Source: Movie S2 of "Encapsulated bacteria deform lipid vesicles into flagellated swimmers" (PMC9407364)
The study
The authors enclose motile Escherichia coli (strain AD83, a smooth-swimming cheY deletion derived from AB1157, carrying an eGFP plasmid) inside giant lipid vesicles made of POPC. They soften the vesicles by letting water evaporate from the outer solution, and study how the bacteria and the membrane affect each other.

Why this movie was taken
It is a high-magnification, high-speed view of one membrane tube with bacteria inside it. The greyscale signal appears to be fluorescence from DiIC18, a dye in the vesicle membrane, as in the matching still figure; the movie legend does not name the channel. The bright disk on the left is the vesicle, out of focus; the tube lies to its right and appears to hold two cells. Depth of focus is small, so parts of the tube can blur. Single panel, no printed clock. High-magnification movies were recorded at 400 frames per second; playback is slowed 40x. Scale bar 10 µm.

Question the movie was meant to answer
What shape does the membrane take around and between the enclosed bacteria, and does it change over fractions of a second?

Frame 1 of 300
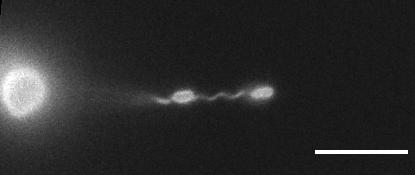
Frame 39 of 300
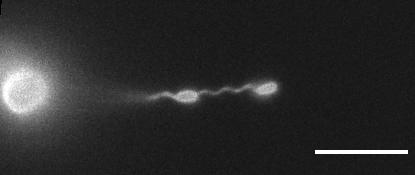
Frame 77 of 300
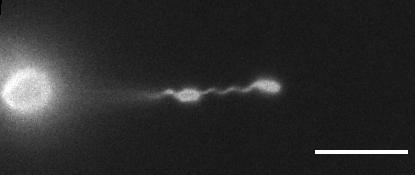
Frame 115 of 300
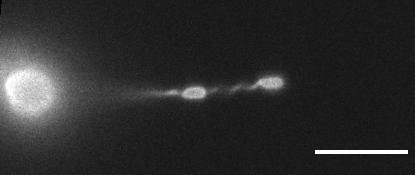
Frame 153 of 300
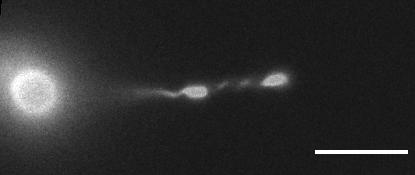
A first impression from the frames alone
One rim deformation may circle the vesicle clockwise through the whole movie, as a hidden swimmer would. The notes put the bulge at the end of the movie, but the close-ups show an earlier one. Seen as a clock face, the vesicle is drawn out toward about 6-7 o'clock in frames 1-9. It bulges lower left by about frame 52, is pointed near 9 o'clock in frame 77, and has a blunt bright apex near 10 o'clock in frames 103-129. It is nearly round or slightly tall in about 146-231, has a corner near 1 o'clock in 248, a point near 3 o'clock in 274 and a bulge near 4 o'clock in 291. Both visible episodes move clockwise. Going from 9 o'clock (frame 77) to 3 o'clock (frame 274) on a disk about 5 µm wide gives roughly 16-17 µm/s at 2.5 ms per frame. Frames 1-77 give a similar rough rate, and both are plausible E. coli swimming speeds. Inference: a third bacterium may circle along the inner wall, weakly seen near the top because it leaves the outline plane or pushes less there. Two unrelated swimmers, or a slowly rotating elongated shape mode of a floppy vesicle, remain possible. The vesicle is defocused and close to the field edge early on, so the positions are approximate.

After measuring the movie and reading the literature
A bulge travels clockwise around the parent vesicle
In the one lipid bubble filmed here, a small outward bulge moves clockwise about three quarters of the way round the edge in 0.74 seconds, as it would if an unseen bacterium were swimming along the inside wall, though no such bacterium can be seen.

One vesicle, about 5 µm across, was filmed for 0.75 s with two bacteria in its tube. The first reader proposed that one rim bulge circles it clockwise, driven by a hidden third cell.

The missing proof comes first. No third cell is visible, no cell-free or dead-cell vesicle was filmed at this speed, and none of the four other movies can test repetition. The cause is therefore inferred.

The motion is real. In both strong episodes (2 of 2) the outward peak moves clockwise: 6.7 to 10.5 o'clock by frames 139-151, and 2.0 to 3.7 o'clock in frames 241-295. The best clockwise track over the movie, 6.75 rad/s, averages 0.121 µm against 0.031 µm anticlockwise. A synthetic round vesicle with the same brightness and noise scored at most 0.025 µm, with no consistent direction; a second edge definition recovered the same 6.75 rad/s for frames 90-300. Modes 2 and 3 run clockwise by 12:1 and 7.6:1.

Whether it is one continuous bulge is less certain. In frames 145-240 it is under a pixel high. That window alone still favours clockwise motion nearly joining the two episodes, with shuffle p between 0.005 and 0.04. Against this, the bulge stalls near 9.6 o'clock, early windows alone are poorly directional, the left rim is clipped early, modes 4 and 5 show little bias, and a synthetic 0.07 µm bulge was barely detectable.

A swimmer is the best cause, about 70%. The rate means about 17 µm/s at the membrane, or 13-14 at a cell just inside, against 15.9 ± 6.2 µm/s for this strain in this medium. The peak is 2.5 times its antipode, so it is not purely two-lobed. Whole-vesicle rotation fails: the tube axis turned 5 degrees the other way. Against a swimmer, such a small vesicle should seldom hold another cell (inference), and E. coli in rigid small wells swim more slowly.

The source paper supplies the ingredients: cells swimming under the membrane, bacteria-amplified fluctuations, a cell pushing the wall out, and a drawing of lumen cells distorting it. Neither Fig. 2 nor Fig. S2 adds this vesicle's rim. Orbiting E. coli and a looping particle that deforms a vesicle are published. What remains new is one timed bulge in one vesicle: a new case of an expected behaviour. Lumen GFP over several turns would settle it.

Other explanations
1. Two unconnected pushes or swimmers, early and late (about 13%). For: low height in 145-240, stall at 9.5-9.7, patchy 187-217. Against: the middle window alone is clockwise and nearly joins both (17, 31, 38), at p 0.005-0.04.
2. A rotating elongated shape without a swimmer, or thermal flicker (about 8%). For: mode 2 is the largest and there is a weak opposite lobe (11). Against: 12:1 direction bias (31); peak 2.5 times antipode (11); thermal flicker has no preferred sense (established knowledge). No cell-free vesicle was available as a control.
3. Whole-vesicle rotation or flow from the tube cells' flagella (about 4%). Against: the tube axis turned about 5 degrees the other way while the bulge went about 270 (25); torque about the tube axis cannot carry a feature from the far pole to the tube pole (inference).
4. Field-edge clipping, defocus, or pull by a second out-of-focus body at upper left (about 5%). For: early clipping; a glow at 9-10 o'clock (31) and a larger faint outline in Fig. 3A (22); may explain the stall. Against: the late bulge is away from the edge and that glow; a round synthetic vesicle with the same glow gave no track (38).

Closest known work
Nearest: PMC9407364 (opened, source). Same: motile E. coli in deflated vesicles swim under the membrane and push it out. Left as new: one bulge followed round the rim at 400 fps, with direction and rate, in one vesicle.
PMC11753501 (opened, passages): single E. coli circle along rigid wells 5-30 µm wide, about 5.6 µm/s at 7 µm; no soft wall.
PMC12931262 (opened, passages): a magnetically spun particle loops inside a vesicle and visibly deforms it; not a bacterium.
PMC12084157 (opened, abstract and first results): travelling membrane deformations in vesicles, driven by microtubules and motors on about a 10 s timescale; no swimmer.
PMC13333194 (not opened, search abstract): an alga in a liposome deforms and propels it.
The B. subtilis and Janus-particle studies (source refs 14, 15) were not found in the searches and not read.

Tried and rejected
First contour locked onto the black left border until about frame 193: discarded. Second (8, 11) had a blind sector near 9 o'clock, giving 2.5 rad/s for frames 1-130 with little direction (0.258 vs 0.234 µm); extrapolating it missed the late frames. Third (17) shrank the gap: frames 1-130 gave 5.25 rad/s, 0.153 vs 0.059. Co-rotating averages, meant to reveal a cell, were dominated by the upper-left glow and showed none (11). Vesicle speed against bulge position: vesicle 2.8, 3.6, 5.2, 4.9 µm/s, leading cell 2.9, 4.0, 1.9, 3.7 µm/s along the image; early circle fits are clipped, so no claim (25). Sensitivity test: a 0.07 µm bulge is close to the limit and fitted rates scatter (38). Other movies could not be used.

